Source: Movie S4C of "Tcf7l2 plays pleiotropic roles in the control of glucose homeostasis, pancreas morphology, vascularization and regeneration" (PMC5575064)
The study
Tcf7l2 is a transcription factor of the Wnt pathway, and variants of its human gene are linked to type 2 diabetes. The authors use zebrafish with a tcf7l2 mutation to study blood sugar, the pancreas, its blood vessels and regeneration. They image live, anaesthetised embryos and larvae mounted in agarose, using a confocal microscope.

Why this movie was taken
It belongs to the description of endothelial cells and the early endocrine pancreas in embryos. No mutation or drug treatment is mentioned for it, so the embryo is presumably unmutated. Green is most likely fli1a:EGFP, which labels endothelial cells (and, less strongly, blood-forming and pharyngeal arch cells). Red is most likely ins:DsRed, which labels insulin-producing beta cells. The movie's own legend was not available, so the lines are inferred. Single panel, 63 frames, probably a time-lapse; no clock or scale bar is visible in the frames seen, and the interval and exact stage are not stated.

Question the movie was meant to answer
Where are the endothelial cells relative to the insulin-producing cells in the embryo, and does this arrangement change during the movie?

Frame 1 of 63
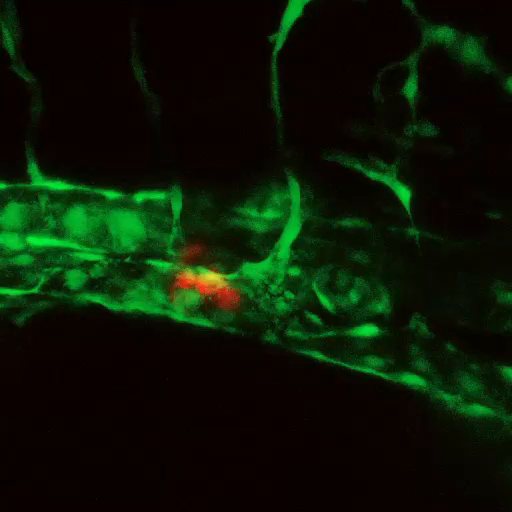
The system is the early endocrine pancreas and the trunk vessels it develops against. Beta cells, presumably marked by ins:DsRed, arise from endoderm and, in zebrafish generally, gather near the midline into one principal islet under the axial vessels. Endothelial cells, presumably marked by fli1a:EGFP, line those vessels. In vertebrate embryos endothelium can signal to pancreatic tissue, while endocrine cells release factors such as VEGF that attract vessels; later these vessels supply the islet and carry insulin away. The movie asks whether this contact exists early and whether it is remodelled.

Here the beta cells already form a small, irregular cluster between the axial vessels and the yolk, with one dimmer patch just dorsal to it, perhaps a cell still joining or lying deeper. Endothelium already adjoins them: a thin strand runs along the cluster's dorsal face and meets a thick vessel curving down from above. Their signals overlap there, more likely from cells stacked in depth than from one cell expressing both reporters. No vessel clearly penetrates the cluster. Elongated endothelial cells outline what is probably the dorsal aorta, with venous endothelium likely beneath, and intersegmental vessels extend dorsally, so trunk angiogenesis is under way. Rounded EGFP-positive cells between the walls may be blood or endothelial cells; one frame cannot show flow.

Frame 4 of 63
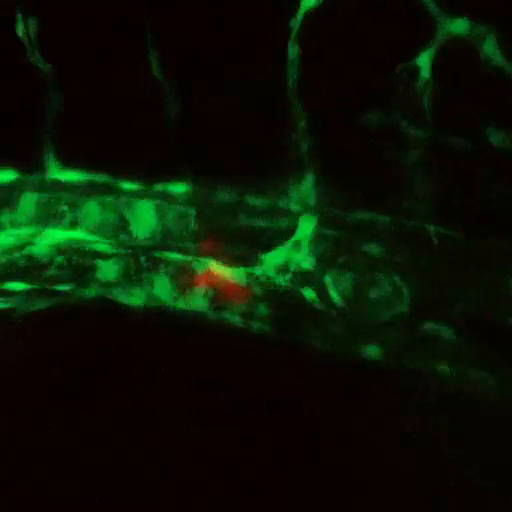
The beta cells and their adjoining endothelium are holding their arrangement while the endothelium around them remodels. The cluster and its dimmer dorsal patch shift in the same direction as the aorta but only about three-quarters as far, probably because the growing or straightening trunk moves a little more than the endoderm beneath it. The patch keeps its distance from the main group. The thin endothelial strand still lies along the cluster's dorsal face, and none has visibly entered it.

The rounded EGFP-positive bodies within the aorta keep their order and spacing over these frames. They are therefore more likely attached endothelial cells seen face-on in the side wall than the circulating blood cells I allowed for earlier.

Ventrally, a cell beneath the aorta moves toward the cluster faster than the tissue shift, and its neighbours change outline, suggesting motile endothelial precursors. The base of the thick vessel becomes a mesh with gaps, perhaps as sprouts rearrange. Several vessels fade at once by frame 4, together with dimmer DsRed, which suggests a focus shift rather than regression or lost insulin expression.

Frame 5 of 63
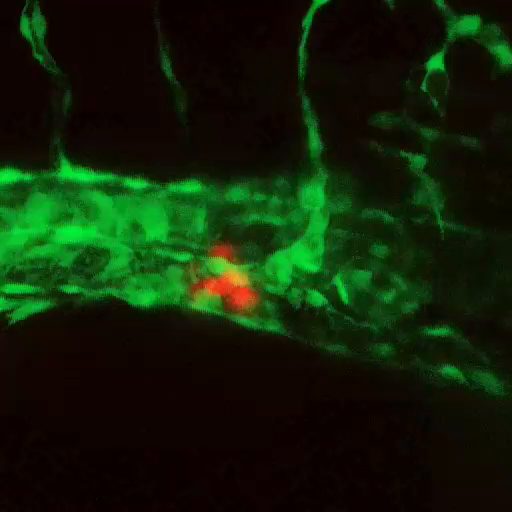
The beta cells and endothelium keep their close arrangement, now clearer because both reporters jump in brightness together across the embryo, above the level of frame 1. That points to a changed acquisition setting or depth range, not a burst of insulin or fli1a expression, so structures that first appear in this step may simply have been missed before.

The dorsal patch now resolves as a rounded body about the size of one cell, so it is probably a beta cell not yet packed into the main group, which itself looks like a few rounded cells. An EGFP-positive cell lies between this dorsal cell and the rest, and another sits against the group's yolk-facing side. Endothelium therefore borders the beta cells on more than one face, at least in projection, rather than only dorsally as I first described. This could allow local signalling, but no lumen or flow is evident.

The gaps at the thick vessel's base have largely filled, so I overread them as sprout rearrangement; they were probably partly an imaging effect. In this step the cluster and intersegmental vessels shift along the trunk by the same, unusually large amount, so this is movement of the whole sample or tissue, not migration.

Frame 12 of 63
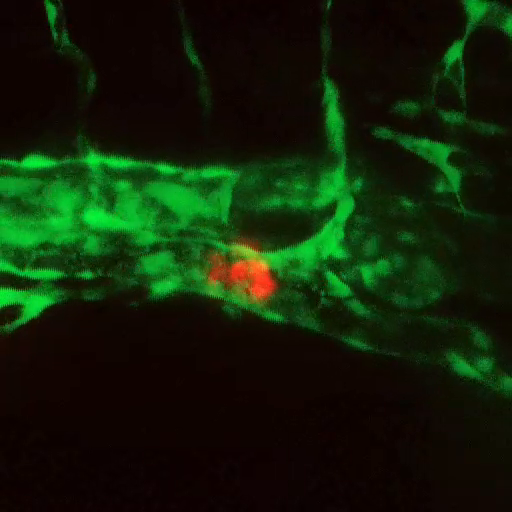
The endothelium is consolidating along the dorsal face of the beta cells. The thick vessel's base, blunt and lumpy at frame 5, draws out over successive frames into a smooth arc continuous with the strand over the cluster. Endothelial cells are probably elongating and aligning along this route. Because I already saw contact here in frame 1, this is better read as remodelling of an existing link than as a new one, and a lumen remains unproven.

The beta cells are also packing slightly closer. The dorsal cell rides with the general tissue shift but ends nearer the main group, while the EGFP-positive wedge between them thins to a narrow band. That suggests coalescence, although the cell's dimming means it may partly be sinking out of focus. Endothelium still borders the cluster without clearly entering it.

Above the cluster, the arc now outlines an EGFP-negative space facing a sharp transverse endothelial edge of the aorta. This could be a lumen or unlabelled tissue.

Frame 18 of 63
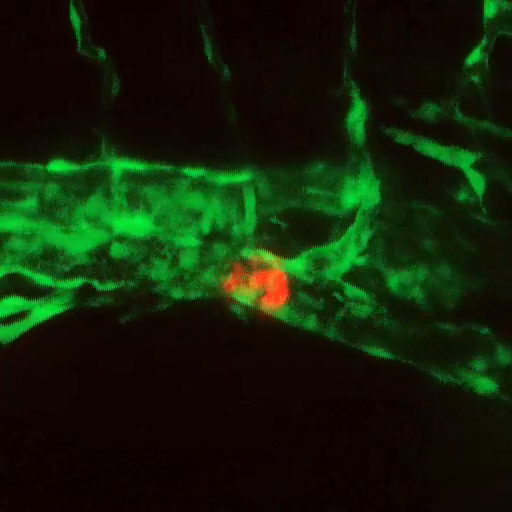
The beta cells are gathering into a more compact islet while endothelium presses against two of its faces. The dorsal cell I was tracking is no longer separate: by frames 16-18 its dim DsRed lies tight beneath the endothelial cap and adjoins the rest, and a second dim lobe at the flank has also closed up. The brighter beta cells form a crescent around a notch on the yolk-facing side, where an EGFP-positive cell becomes distinct. It may be nestling in as the beta cells rearrange, but overlap in depth could look the same, so vessel entry is not shown.

The cluster moves only about two-thirds as far as the aorta and intersegmental vessels, so the small lag seen at the start persists; axial tissue is probably sliding past the endoderm. The arc nevertheless stays attached to the islet.

Beside the aorta's transverse edge, a faint rounded cell bulges into the EGFP-negative space, followed by a fine, filopodium-like process. This suggests exploratory cell behaviour and weakens the idea that the space is an open lumen.

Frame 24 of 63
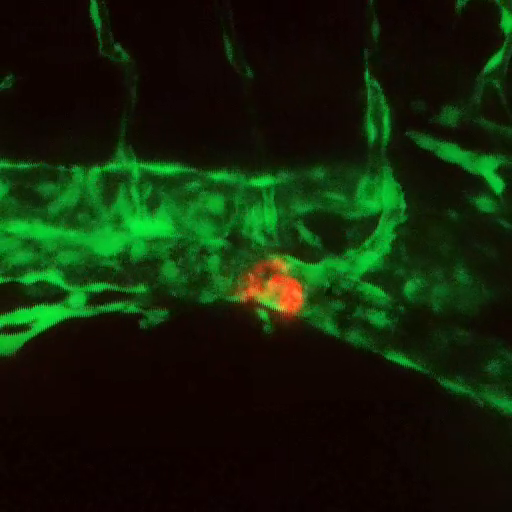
The intersegmental vessel above the arc appears to be opening into a tube. Its endothelium is a solid cord through about frame 21, then separates into two parallel walls around an EGFP-negative core that persists to frame 24. In zebrafish intersegmental vessels generally, blood pressure helps expand such lumens, but flow is not visible here, and a changed optical plane could contribute. The aorta's transverse edge also resolves into paired lines, perhaps two cell borders or a small tube.

The filopodium-like process I saw earlier thickens into a spindle-shaped body, more consistent with an elongating cell than a lone filopodium.

The beta cells remain capped by the arc, but form a thin dorsal arch beside a bright rounded lobe, with a DsRed-poor gap that may hold non-beta endocrine cells. The EGFP-positive notch narrows to a strip, which weakens the idea of endothelium nestling inward. A small EGFP-positive cell, faintly present beneath the islet since about frame 12, sharpens and lengthens. The islet still moves only about two-thirds as far as the aorta, so trunk tissue keeps sliding past it. Farther along the yolk, venous endothelium fills out into a continuous band ending in a faint tuft, and an endothelial body links it to the vessel floor.

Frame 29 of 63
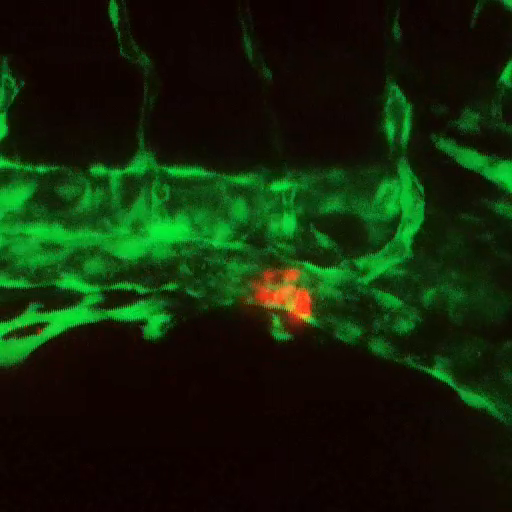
The venous endothelium beneath the aorta is building up its leading edge and reaching toward the yolk. Its leading cell, a faint tuft at frame 24, brightens and thickens into a hooked tip that points yolkward by frame 29, but it hardly advances toward the islet. Below the islet, the small EGFP-positive cell gains a foot. Both resemble migrating endothelial cells. The front probably belongs to the subintestinal vessels, which in zebrafish arise from the floor of the posterior cardinal vein and extend over the yolk (PMC4689221). The two have not joined, and better focus could exaggerate the change.

The islet flattens dorsoventrally, and its DsRed breaks into several cell-sized lobes, so the beta cells probably shift against one another or against unlabelled neighbours. It now moves only about half as far as the aorta, so the sliding of the trunk past it is increasing, and it also drops slightly away from the aorta. The arc now thins above the islet, touching mainly one dorsal corner, so contact persists without entry.

The intersegmental lumen widens but tapers at both ends, suggesting a local cavity rather than a continuous tube.

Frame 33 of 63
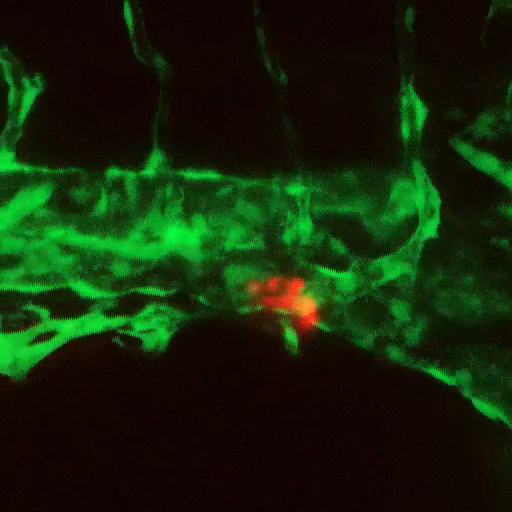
The venous endothelium near the yolk is changing from one blunt leading tip into a more exploratory front. The hook spreads by frame 31 into a frayed tuft with several finger-like processes, and a small bump further back lengthens into a curved sprout. This fits protrusive, migrating endothelial cells, but the tuft advances about as far as the trunk shifts. Its approach to the islet therefore comes largely from tissue sliding, and I overstated its own extension. The cell beneath the islet pulls in its foot and becomes slender, still unjoined.

The islet again lags behind the aorta, and its beta cells spread lengthwise into a flatter group. A faint, rounded EGFP-positive cell becomes distinct at the flank facing the venous tuft, by arrival or refocus. Dorsally, the arc's smooth link to the islet strand becomes notched and nearly interrupted, so contact persists but its connection is still being remodelled.

The intersegmental cavity narrows, which supports an unstable local lumen.

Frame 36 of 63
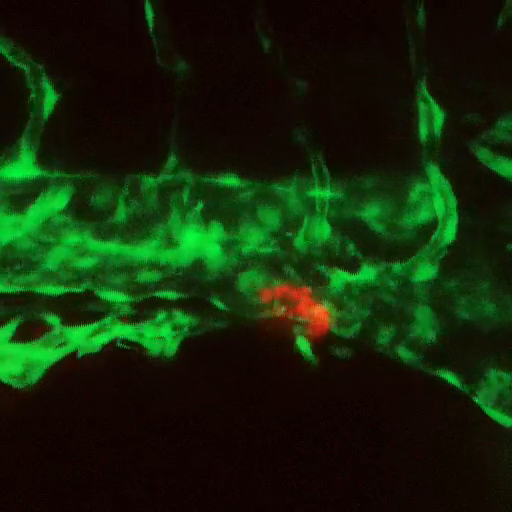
The middle intersegmental vessel is probably organising a tube at its root. Its endothelium now forms two parallel walls running across the aorta's roof and up into the stalk, which favours a small tube over the two cell borders I allowed for at frame 24. A change in optical plane could still help expose the walls, and no flow is evident.

The venous endothelium keeps probing the yolk surface: thin, filopodium-like processes appear behind the leading tuft, one new by frame 35 and longer by frame 36. Yet the tuft and islet move together, both less than the aorta, so the gap stays about constant and the approach noted at frame 33 has paused. Much of their joint movement comes in one large step at frame 36, probably a short pause or repositioning of the sample.

The cell beneath the islet stretches into a longer spindle, still unjoined. The beta cells now curve as a thin dorsal band into a rounded lobe. The arc's notched link is again a thin continuous strand, but it moves with the aorta, slightly widening its separation from the islet's dorsal corner. Endothelial contact is therefore loosening here, with no clear vessel entry.

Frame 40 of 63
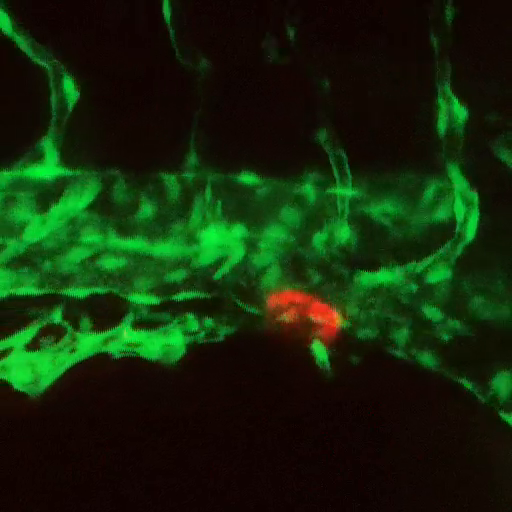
The venous endothelium is resuming its approach to the islet, this time by its own extension. Its blunt lobe only keeps pace with the islet's slow drift, but the processes ahead of it form a looped, frayed front from about frame 38 that by frame 40 has advanced farther than the aorta shifted. The gap to the beta cells roughly halves. Endothelial cells are probably extending and joining processes, although refocusing may reveal some of them. Between frames 39 and 40 the trunk jumps about four times its usual step while the islet barely moves, so some time is probably missing there and the front may have advanced unseen. A fine strand beneath the aorta also lengthens and almost reaches the islet's near flank.

Dorsally, the arc keeps sliding with the trunk and becomes a smooth band with a blunt end, widening its gap from the islet. Endothelial association thus seems to be shifting from the arc toward the venous side, without clear entry.

The beta cells now form a smoother, slightly longer crescent with less distinct lobes, so they are realigning end to end more than packing into a ball. The middle intersegmental vessel's paired walls extend farther dorsally, strengthening the tube reading, while a clump in the aorta wall sends a finger-like process ventrally.

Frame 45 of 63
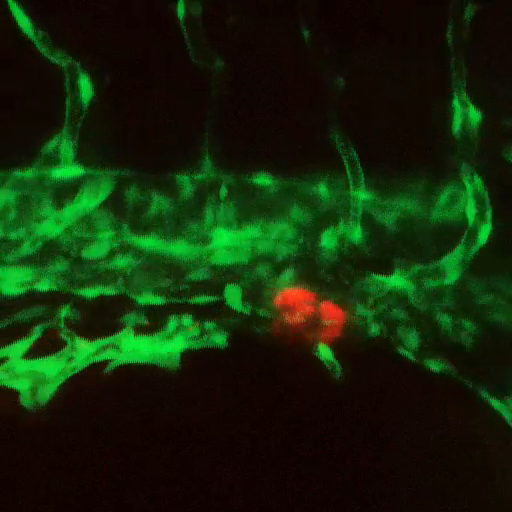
An EGFP-positive cell appears to leave the clump in the aorta wall and migrate ventrally toward the beta cells. The finger-like process I noted at frame 40 lengthens and curves downward at frame 41. Its base then separates from the clump as its bulk moves into the ventral part by frame 42, and it shortens into a compact oval cell at the end of the lower vessel's floor, probably that of the cardinal vein, by frames 44-45. This sequence fits a leading process followed by movement of the cell body. It may be an endothelial precursor, although a motile fli1a-positive blood-lineage cell could look similar. It stops beside the fine strand near the islet, not at the beta cells themselves.

The venous front thickens its frayed processes into a tapered band but draws back slightly while the islet drifts away, so the approach I reported at frame 40 was not sustained.

The beta cells reshape from a crescent into two rounded lobes separated by a cleft without EGFP, so no vessel is seen dividing them. The slender cell beneath keeps its place, while the arc's gap widens slightly.

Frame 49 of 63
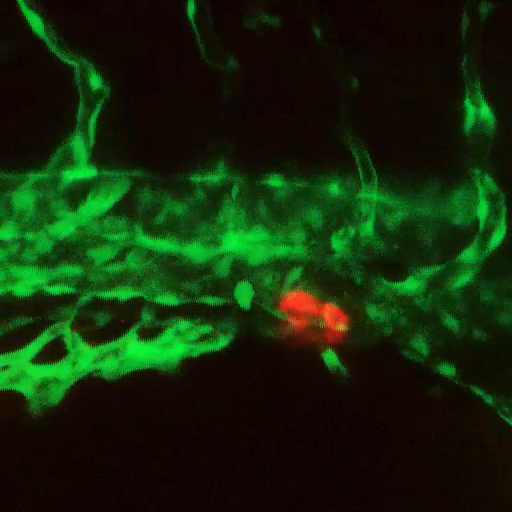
The venous endothelium is building a lattice between the axial vessels and the yolk surface. A spur rising from the yolk-side sheet stops just short of the vessel floor at frame 45, meets it around frames 46-47 and becomes a continuous strut. A second strut, only a blurred patch at first, sharpens by frames 47-48, so an EGFP-negative space is now ringed by endothelium. Sprouts probably met and fused, as in the subintestinal plexus of other zebrafish embryos, though the second may partly have come into focus. The ringed space is more likely tissue between vessels than a lumen.

The leading lobe's frayed margin smooths into a tapered, loop-like end, but its gap to the beta cells stays about constant. The cell that left the aortic clump loses its tail and rounds up, so its migration has paused.

Dorsally, the arc recedes further, while a faint EGFP-positive cell over the islet lengthens into a spindle. EGFP overlaps a small spot on one beta-cell lobe, which could be superposition and does not establish vessel entry.

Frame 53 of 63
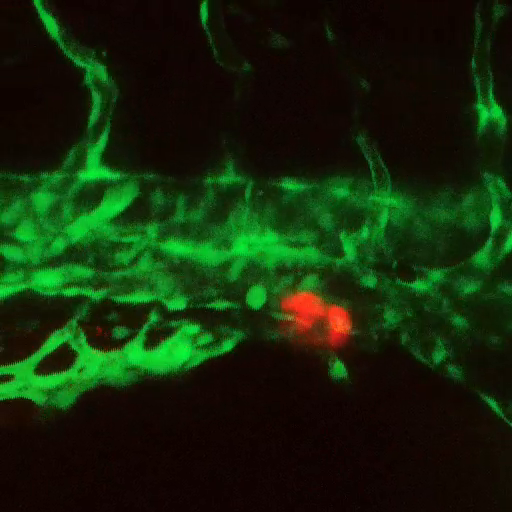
The venous lattice over the yolk is still unstable. The strut that met the vessel floor earlier thins and dims to a diffuse strand, while the second gains a sharp, continuous spur with a small knob reaching almost to the floor. Endothelial cells are probably withdrawing from one bridge while building another, though focus may contribute; I was too firm in calling the first a fused connection. A faint EGFP-positive body in the ringed space changes shape from patch to crescent to oval, suggesting a motile cell, perhaps of a blood lineage. It does not show flow.

The beta cells draw their two lobes together as the cleft narrows. The EGFP spot over one lobe fades by frames 52-53, favouring transient overlap rather than vessel entry. The rounded cell nears the islet largely by moving with the trunk, despite a brief tail at frame 52. Below the islet, the slender cell shortens and its body moves yolkward, leaving a thin process pointing back, so contact there loosens.

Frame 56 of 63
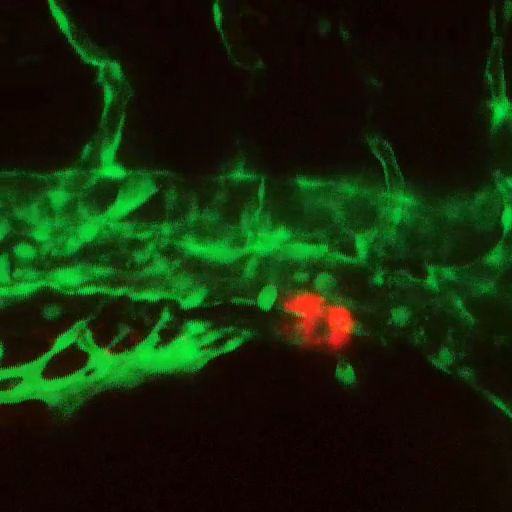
The venous endothelium is dismantling one bridge to the vessel floor while its leading edge becomes exploratory again. The older strut thins at frame 54, then retracts to a stub by frame 56. The second spur straightens but has not clearly joined the floor. The leading lobe separates into several finger-like processes, and because the islet hardly moves, their tips close its gap by about a sixth, to a little over a third of the islet's length. The approach is slow and no faster than the trunk's own shift, so part of it may be passive.

The faint cell within the lattice is round at frame 54, irregular at frame 55 and spindly against the endothelial sheet at frame 56. If it is the same cell, this favours a crawling cell, possibly a macrophage, over passively carried blood.

The beta cells enclose a DsRed-poor pocket between their lobes, so the closing cleft did not produce a solid islet; unlabelled endocrine cells may occupy it. Trunk sliding brings the rounded EGFP-positive cell closer, while the fine strand beside it still touches the islet's near flank. The cell below rounds up but keeps a fine process toward the islet. None visibly enters.

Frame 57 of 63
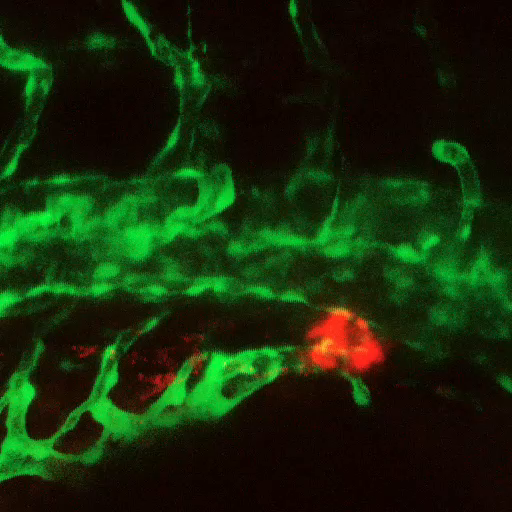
The venous plexus now lies beside the islet and has expanded over the yolk, but the jump from frame 56 is far larger than earlier steps. The trunk shifts about twenty times its usual step, so recording probably paused for a long time and the order of events is lost. The lattice's ringed opening, if it is the same one, lies about twice as far below the vessel floor, and longer struts with faint upper ends connect or nearly connect the two. Extension under traction from the spreading plexus is plausible, so the dismantling I described at frame 56 was temporary or partly a depth effect.

The leading fingers have become a broad loop whose tip stops about a quarter of an islet length from the near flank, with a faint EGFP-positive strand spanning the remainder; a thin extension of the vessel floor meets the islet's dorsal corner. The trunk again moved much farther than the islet, which also dropped away from the aorta.

The beta-cell mass is clearly larger: its DsRed area is about 45% greater and it is rounder, with small DsRed-poor pockets, so beta cells were probably added or enlarged during the gap, though changed imaging could contribute. EGFP overlap within the islet outline suggests close contact or entry, which projection cannot separate. The cell below now has a stalk reaching the islet. The rounded EGFP-positive cell is no longer identifiable. DsRed-channel speckles between struts, sparse before, are now abundant; they are probably autofluorescent cells rather than new beta cells.

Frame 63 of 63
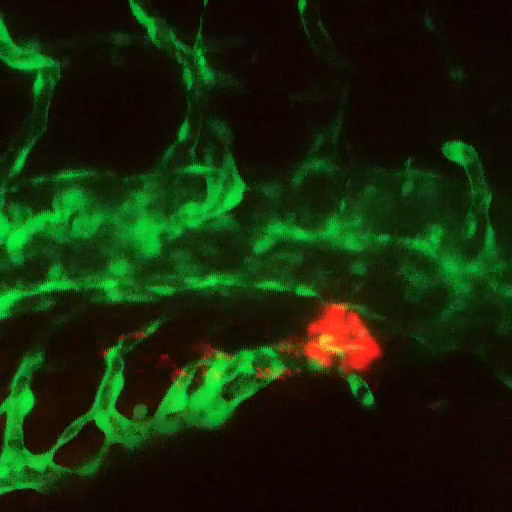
The venous plexus is settling beside the islet, with its endothelium probably forming tubes. The middle strut keeps two walls around an EGFP-poor core, and the openings in the leading loop, already present at frame 57, become sharper; they may be lumens or gaps between sprouts, and no flow is evident.

The beta cells hold their place and size as the trunk slides slowly past, and the loop tip stays a short distance from their near flank. EGFP overlap within the islet persists and lengthens into a streak, unlike the earlier transient spot. An endothelial process may lie on or between beta cells. In similar reporter embryos endothelial cells are seen within the beta-cell core by 40 hours (PMC6401103), so entry is plausible, but projection cannot settle it here. The cell below loses its stalk and from frame 61 surrounds an EGFP-negative hole, perhaps a vacuole or early lumen.

Rounded EGFP-positive cells appear between struts at frames 60 and 63, probably passing blood-lineage cells. The DsRed-channel speckles change shape and creep across the struts toward the islet, and a faint streak in the same channel comes to lie between the islet and the loop. They may be moving autofluorescent pigment cells or macrophages; a beta-cell process is possible for the streak.

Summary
Beta cells assemble into a compact islet while vessels are remodelled around them. In zebrafish generally, beta cells express VEGF and form beside vessels (PMC6401103); this movie shows positions, not signals. No clock is visible, so times are frame numbers.

At frame 1, an irregular beta-cell cluster lies under a dorsal endothelial strand joined to an arc of vessel. By frame 18 the separate dorsal cell adjoins the group, and the arc's endothelium caps it. From the start the trunk vessels slide past the slower-moving islet: the islet travels about two-thirds as far as the trunk up to frame 24, about half by frame 29 and a quarter or so by frames 49-56, while also dropping away from the aorta. The arc separates from it (about frames 36-49). Meanwhile, venous endothelium extends over the yolk, probing with fine processes and making and losing bridges (frames 24-56). This is probably the subintestinal plexus, which arises from the floor of the posterior cardinal vein (PMC4689221). Intersegmental vessels develop paired walls, suggesting lumens. After a probable long recording gap before frame 57, the plexus is larger, its tip lies beside the islet, and the islet is rounder with about 45% more DsRed area. Several struts look tubular.

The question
The movie answers this partly. Endothelium first lies dorsal to the beta cells, closely capping them (frames 1-24). The arrangement then changes: the arc thins and separates (frames 24-49), leaving individual EGFP-positive cells and a fine strand at the near flank, and the venous plexus comes to lie beside the islet (frames 57-63). The venous front's gap to the islet halves around frame 40, partly reopens, then slowly closes again before frame 56. Part of the change comes from trunk sliding and part from plexus growth, but the gap before frame 57 hides the final approach. The EGFP overlap within the islet at frames 57-63 could be entry or superposition; in other embryos endothelial cells lie within the beta-cell core by 40 hours (PMC6401103). Neither perfusion nor signalling is shown.

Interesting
1. The axial vessels move past the islet by about 0.6 of an intersegmental spacing between frames 1 and 49, and about 1.2 by frame 63. Differential growth of trunk and endoderm could thus replace the islet's vascular neighbour. The sliding is clear; its cause is uncertain, and straightening or mounting could contribute. Tracking somites, gut and islet together in free-growing and mounted embryos would test this.

2. A slender EGFP-positive cell stays beneath the islet, faintly from about frame 12 and clearly from frame 24, despite the sliding. What is probably the same cell surrounds an EGFP-negative hole at frames 61-63. It may be an anchored endothelial precursor forming a lumen, or a vacuolated macrophage. Persistence is fairly sure up to frame 56 and inferred across the gap; identity is not known. kdrl and mpeg1 reporters, then ablation, could test identity and function.

3. DsRed-channel speckles are sparse before frame 56 but abundant around the plexus from frame 57, and they creep toward the islet. I favoured autofluorescent pigment cells, but macrophages carrying beta-cell debris are possible. Confidence is low. Embryos lacking ins:DsRed, spectral imaging and a macrophage reporter would distinguish these.

